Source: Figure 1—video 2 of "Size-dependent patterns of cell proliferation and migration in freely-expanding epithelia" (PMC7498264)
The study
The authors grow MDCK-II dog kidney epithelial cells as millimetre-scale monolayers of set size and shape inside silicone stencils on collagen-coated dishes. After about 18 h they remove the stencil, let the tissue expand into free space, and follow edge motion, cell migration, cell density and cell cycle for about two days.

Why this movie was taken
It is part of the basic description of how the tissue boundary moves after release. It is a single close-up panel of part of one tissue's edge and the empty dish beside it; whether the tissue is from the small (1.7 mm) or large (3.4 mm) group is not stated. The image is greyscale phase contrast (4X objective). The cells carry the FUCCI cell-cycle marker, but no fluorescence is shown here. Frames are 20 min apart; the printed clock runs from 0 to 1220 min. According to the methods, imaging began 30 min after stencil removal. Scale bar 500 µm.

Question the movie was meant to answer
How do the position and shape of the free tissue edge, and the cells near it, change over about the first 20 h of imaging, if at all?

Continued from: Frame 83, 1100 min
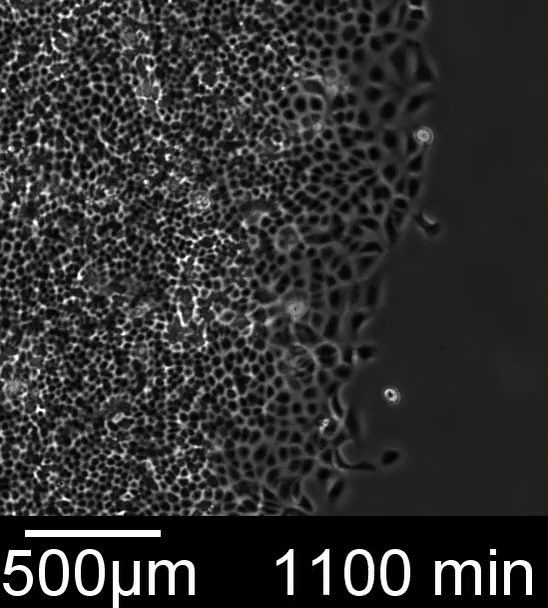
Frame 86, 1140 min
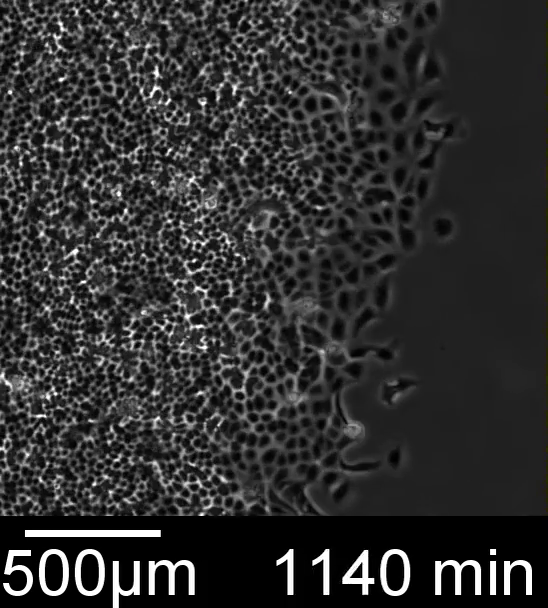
The border's rounded leaders are regaining traction, so cell death no longer explains the persistent sphere outside the lower margin. It sends out dark arms by 1120 min and is spread and branched by 1140 min. This cell stayed viable, through prolonged mitosis or reversible rounding, although daughters are not clearly resolved. The retracted upper leader stays bright until 1120 min; at 1140 min dark, spreading material lies on both sides of a bright strip, which fits either one cell respreading or two new daughters rebuilding their adhesions.

The escaped cell's homecoming was brief. It withdraws its tail by 1120 min and stays compact, with a clear gap from the sheet, so any contact formed was weak.

On the lower margin, a dark cell stretches out about 40 µm, mostly by 1120 min, still joined to a cell behind it. Below it, an elongated margin cell rounds up by 1140 min, possibly for mitosis. The curved edge there does not advance, while the connected margin above still gains roughly 20 µm.

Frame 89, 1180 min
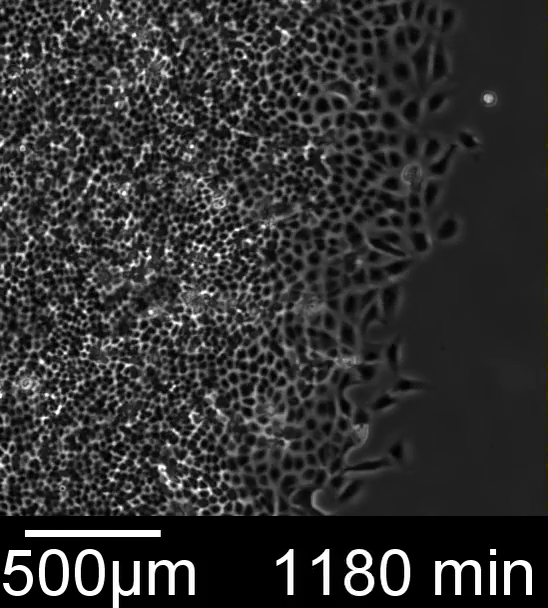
The persistent lower sphere now resolves into two cells, making prolonged mitosis the better explanation for its long rounding. Its branched body separates by 1160 min into two dark, spread bodies that move apart while staying close; two cells that had been rounded together remain an alternative.

The upper leader group stretches into an open ring of thin links by 1160 min, with one spread body on each side, so the rounded leader probably divided too. The ring is gone by 1180 min. One dark cell remains near the sheet's outermost arm, while a small, bright sphere lies alone about 80–90 µm beyond the margin. It probably came from the ring's outer cell losing its grip, although a loose, drifting cell could look similar.

The sheet largely catches up with the escaped cell, which scarcely moves as a margin cell advances about 25 µm and nearly closes the gap. The stretched lower-margin cell turns along the border. The upper margin gains roughly 15–25 µm. Deeper in the sheet, a folded or dome-like patch flattens by 1180 min, perhaps as local crowding or trapped fluid is relieved.

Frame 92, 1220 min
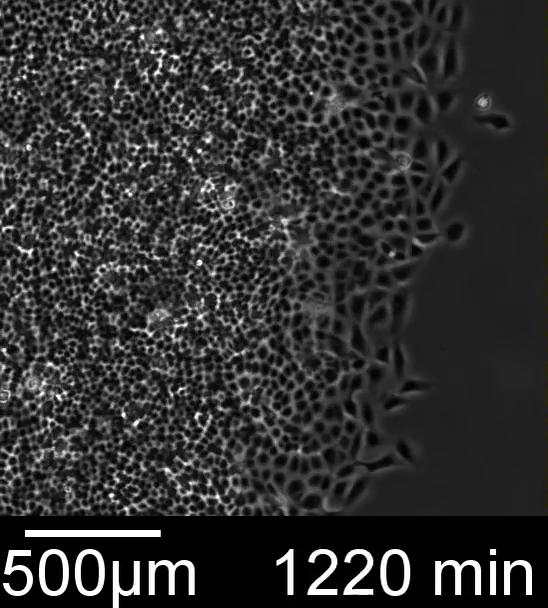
The border ends the movie still advancing as a connected sheet while individual leaders come and go. The upper leader breaks away: by 1200 min it forms a crescent along the border with no visible link, and by 1220 min it is elongated and lies roughly 60 µm from its starting place. It has probably repolarized after losing its junctional pull. The nearby sphere stays round and shifts about 15 µm, so dying, weakly attached or mitotic all remain possible.

A margin cell reaches the long-escaped cell by 1220 min, apparently renewing contact. On the lower margin, the bright cell is replaced by a dark, spread one by 1200 min, and flattened cells then fill much of the curved edge, ending its stall.

The upper margin gains about 15–20 µm. A broad band of enlarged cells now separates it from the small, packed interior. Cells near the front move outward faster than those deep inside, roughly 29 against 18 µm/h over the last few hours, so the sheet is being stretched toward its edge. That fits crawling and spreading there driving expansion; division's share is not read directly from phase contrast.

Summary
MDCK-II cells expand as a crawling sheet. Leaders pull on the substrate, followers stay coupled and flow outward too, and division adds cells. The smooth margin present at 0 min breaks by 160 min into leader-led fingers with large followers behind them. From 320 to 440 min, fingers recruit more leaders and merge sideways. Bays then fill, and the two deepest close between about 580 and 640 min, the lower one mainly because one flank crawls across it.

From about 780 min, traction repeatedly outpaces cohesion at the tips. Cells stretch links, break free by 800–820 min, and may rejoin. Front cells round up from 500 min and more often after 860 min; several give way to pairs, favouring division. At 1040 and 1080 min, rounded cells are pulled back to the sheet. The connected margin keeps moving and ends at 1220 min with enlarged border cells in front of a tightly packed interior. Traction, junctional tension and Rac or actomyosin activity are inferred from movement and shape.

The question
The movie answers this clearly for position and shape, less for mechanism. The edge advances throughout, by about 0.7 mm on average in 1220 min (34 µm/h). It starts slowly (about 24 µm/h to 300 min), is fastest at 300–600 min while bays fill (about 47 µm/h), then slows to about 38 and 29 µm/h. These values take the printed bar as 250 µm, because the same edge appears in the paper's whole-tissue movie at half the printed size. There it is one flank of the large tissue. Shape goes from smooth (0 min) to fingered (160–440 min), then to a more continuous but irregular front. Border cells enlarge and flatten. One partial edge cannot show whether tissue size matters; in the whole-tissue movie, the small and large examples both gain about 650 µm in radius over this period. Phase contrast cannot measure forces.

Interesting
1. The sheet stretches without thinning out. Deep cells move outward at about 18 µm/h and cells near the front at about 29 µm/h late in the movie, which should dilute the tissue. Yet a fixed strip holds about a third more cells at 1220 min than at 0 min, though most of that rise comes by 160 min. Cells in view rise from about 180 to nearly 2000; inflow from outside the field supplies roughly half, so division must supply much of the rest. I am confident of inflow and stretching, less so of the shares. Nuclear tracking, with and without a division blocker, would separate them.

2. Rounded front cells snap back 60–70 µm to the sheet within 20 min (1040 and 1080 min), suggesting that their links carry tension normally balanced by substrate grip. I am moderately confident. Laser-cutting the links and measuring recoil, with or without myosin inhibition, would test it.

3. Mitotic rounding may last unequally long at the edge. Several front cells give pairs within 20–60 min, but one separated cell stays round from 1000 until about 1120 min before resolving into two. Isolation, or loss of grip, may slow division. I am unsure; few cells were followed. The tissue's FUCCI signal, with a chromatin marker, could compare mitotic duration in attached and separated cells.

